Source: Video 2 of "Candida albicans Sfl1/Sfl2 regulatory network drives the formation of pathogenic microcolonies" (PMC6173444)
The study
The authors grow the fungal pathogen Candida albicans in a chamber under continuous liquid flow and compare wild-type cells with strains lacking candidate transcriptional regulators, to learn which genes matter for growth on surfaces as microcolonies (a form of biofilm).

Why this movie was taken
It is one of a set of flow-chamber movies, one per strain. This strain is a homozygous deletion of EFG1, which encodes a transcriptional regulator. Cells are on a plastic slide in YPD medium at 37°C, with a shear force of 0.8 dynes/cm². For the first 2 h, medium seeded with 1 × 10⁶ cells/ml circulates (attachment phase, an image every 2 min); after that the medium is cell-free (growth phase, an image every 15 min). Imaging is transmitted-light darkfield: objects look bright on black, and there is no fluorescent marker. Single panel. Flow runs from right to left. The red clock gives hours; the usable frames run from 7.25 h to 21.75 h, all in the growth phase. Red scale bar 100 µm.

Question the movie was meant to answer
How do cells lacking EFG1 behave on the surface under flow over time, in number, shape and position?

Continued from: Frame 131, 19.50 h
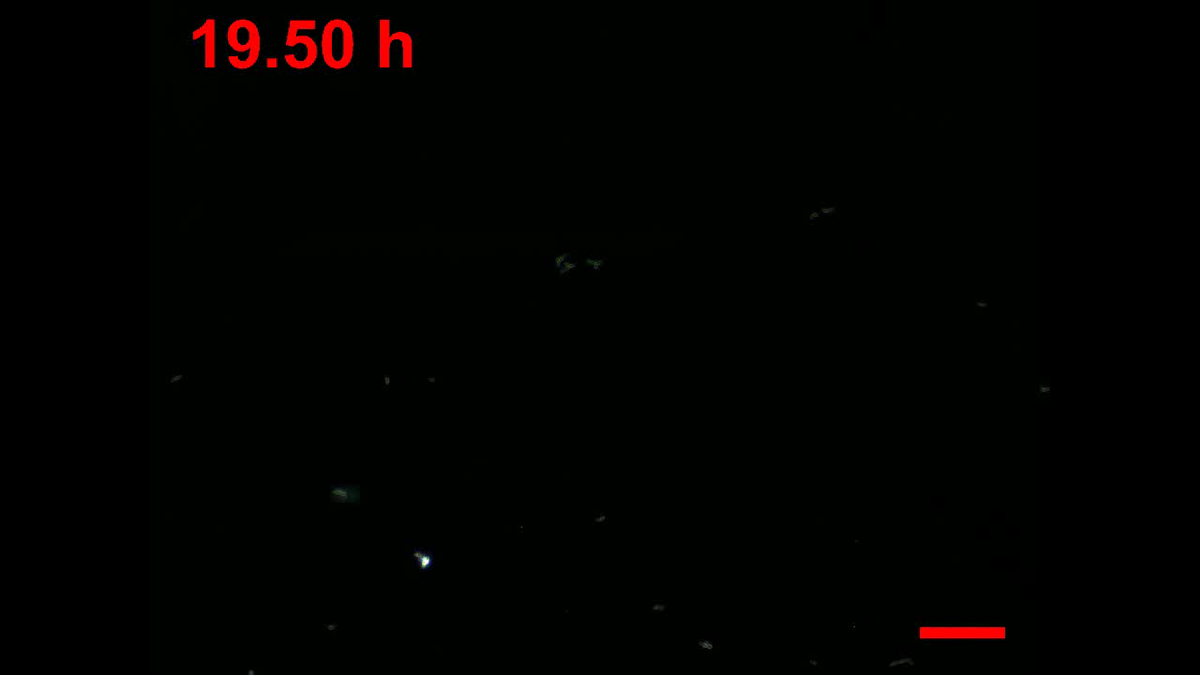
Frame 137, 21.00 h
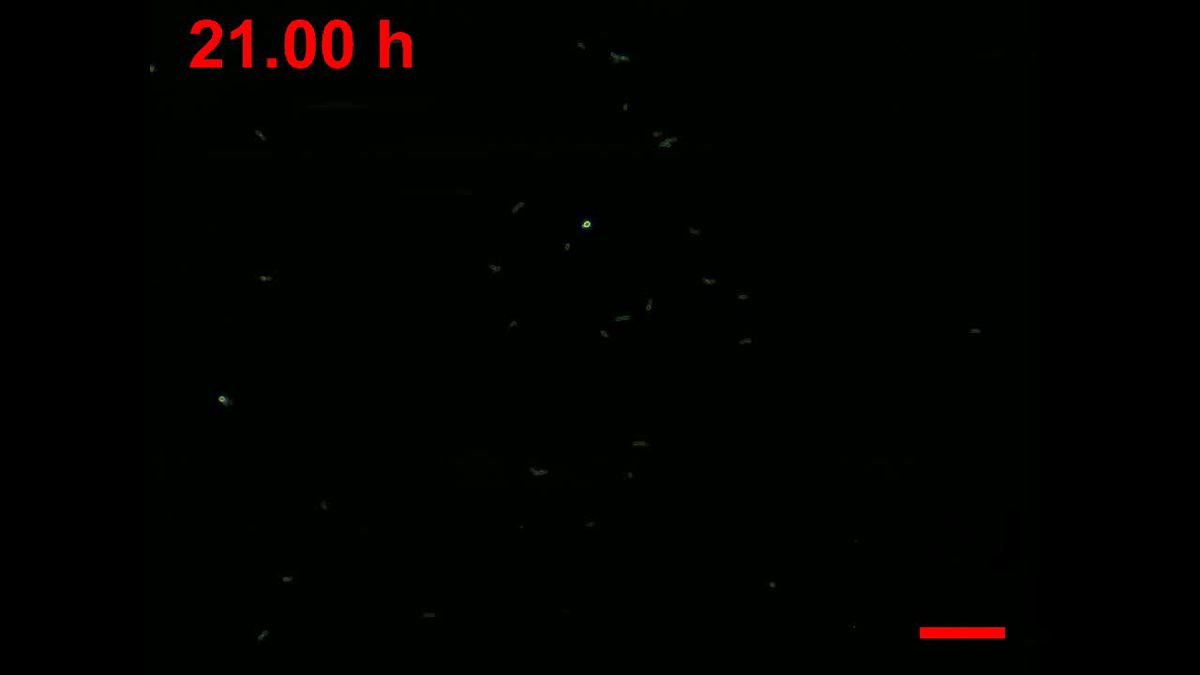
Efg1-deficient cells are first exchanged completely, then recolonise. By 19.75 h none of the sixteen earlier units keeps its site, including the lower clump and the pair that had grown into a branched group. Long persistence therefore reflected a grip that could still fail. About eight units replace them at once and thirteen by 20.00 h, among them a many-celled curved chain, probably captured intact.

A second, partial loss follows between 20.25 and 20.50 h: about six of fourteen units leave, including the curved chain and its neighbour, while a similar number land elsewhere. A small group that reoriented and crept about 10 µm downstream also goes, supporting creep as a prelude to release. After that almost every unit holds and more settle, bringing the total to about thirty by 21.00 h. The upstream supply of loose cells had thus not run out. Many newcomers land in a central patch, perhaps shed by a colony upstream, and faint flow-aligned streaks suggest cells still in transit.

Several settled cells gain lobes by budding, but a bright round central cell does not clearly enlarge, so it may be arrested, dead or standing on end. I see no clear hyphae.

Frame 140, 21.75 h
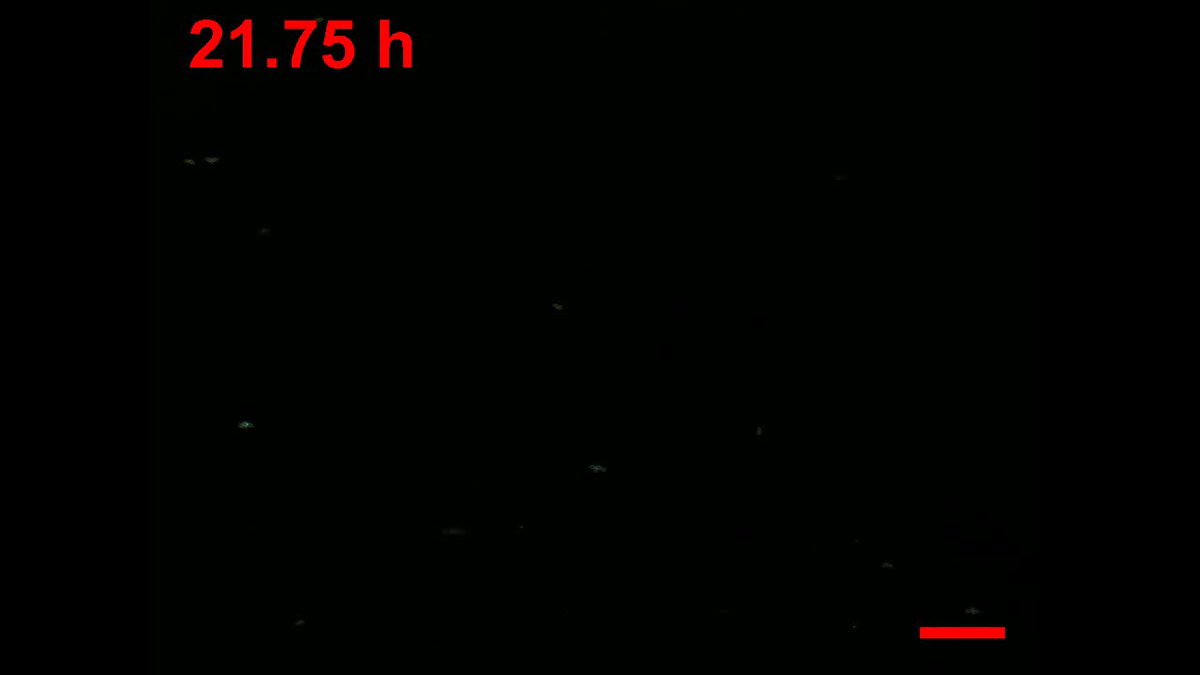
Efg1-deficient cells go through two more abrupt exchanges and end with only about a dozen units on the plastic. By 21.25 h the central patch of recent arrivals has been stripped and about thirty units have become ten. Two pairs, one near each side of the field, keep their sites. The bright round central cell is also gone; a similar one now sits about 400 µm downstream, perhaps the same cell re-caught.

Almost all the remaining units hold to 21.50 h while a few cells settle. By 21.75 h even those two pairs are gone, and apparently only one central unit and one near the downstream edge stay put. Several small groups land on bare plastic, with no clear hyphae among them. A flow-aligned blur is probably a cell in transit.

From colonies covering about a third of the plastic at 7.00 h, the mutant is down to about 0.1%, although its cells bud and re-attach throughout. In the matching wild-type movie, small units also come and go, but large filamentous colonies stay and cover about a third of the field at this time. Without Efg1, the shortfall is therefore durable adhesion in the later growth phase, with poor filamentation a likely contributor, rather than attachment or division. In a similar flow system at 23°C, cells lacking Efg1 likewise built up normally at first and lost their hold later [PMC6707306].

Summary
*Candida albicans* colonises a surface by gripping it with adhesins, dividing and retaining its daughters, usually with the help of hyphae. Cells lacking Efg1 manage the early part. They attach, bud and build branching colonies that cover about 41% of the plastic at 4.5 h and 36% at 7.00 h, with a few lengthening filaments among them. Then almost the whole layer goes within 15 minutes: at 7.25 h about 2% is covered, by roughly a hundred units, mostly elongated yeast-like cells and pairs. The remaining cells bud steadily, roughly once an hour in quiet periods, while flow trims daughters, pivots groups and makes some creep downstream. Further abrupt losses cut them to about fifty by 8.25 h, thirty-five by 9.25 h and fourteen by 10.00 h. Losses often coincide with arrivals, probably progeny shed upstream, so from 11 h numbers swing between about eight and thirty-five while few cells stay. Exchange is nearly complete at 14.25, 15.75, 16.75, 17.50, 19.75 and 21.25 h. One clump site stays occupied from 7.25 h to 19.50 h, then empties. About a dozen units, none a large colony, remain at 21.75 h.

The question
Cells lacking EFG1 attach and multiply well for about seven hours, then lose their hold. Coverage falls about eighteenfold between 7.00 and 7.25 h, and unit number a further eight- to tenfold by 21.75 h, with partial recoveries (12.25, 15.75, 21.00 h). Afterwards they stay mainly short and yeast-like, in pairs, chains or small clumps; filaments are rare. Few keep their position: between disturbances most hold for an hour or so, then are swept away and replaced. The wild-type movie differs in outcome: it also sheds many small units, but large filamentous colonies persist and cover about a third of the field at 21.75 h. The fault without Efg1 is therefore in keeping hold late, not in attaching or dividing, as also reported in a similar flow system at 23°C [PMC6707306]. One movie per strain, 15-minute intervals and no complemented strain limit how firmly this can be blamed on EFG1.

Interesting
1. Losses come in synchronous pulses, often with simultaneous arrivals, about every half hour to hour and a half. The largest, at 7.00 to 7.25 h, took colonies of every size. Bubbles or flow pulses may strip weak cells here and upstream while delivering others, or the layer may have weakened first; wild-type early biofilms in rich medium can also lift off abruptly [PMC2647545]. Synchrony is certain, cause is not. Seconds-scale imaging with pressure logging and a bubble trap would test this.

2. After 7.25 h the three longest-held sites, the lower clump (about 12 h), the upstream group that became three-armed (about 8 h) and the central clump (nearly 7 h), were already occupied at 7.25 h; later arrivals rarely lasted as long. Contacts may strengthen with time, a few cells may adhere unusually well, or the plastic may be locally rough. Moderately sure of the pattern. Lineage tracking, stepped shear and reseeding the same slide would separate these.

3. The mutant population can filament a little. Before the mass loss a few slender filaments lengthened, one from about 40 to 125 µm between 3.50 and 7.00 h. The branched filament of about 80 µm that appeared at 13.00 h did not extend, then left whole by 14.00 h, so it probably formed upstream and may have been dead. Cells lacking Efg1 are known to form pseudohyphae under flow [PMC6707306], though a contaminant is possible. Confident of the growth, less so of its type. Septum and viability staining and genotyping would test it.

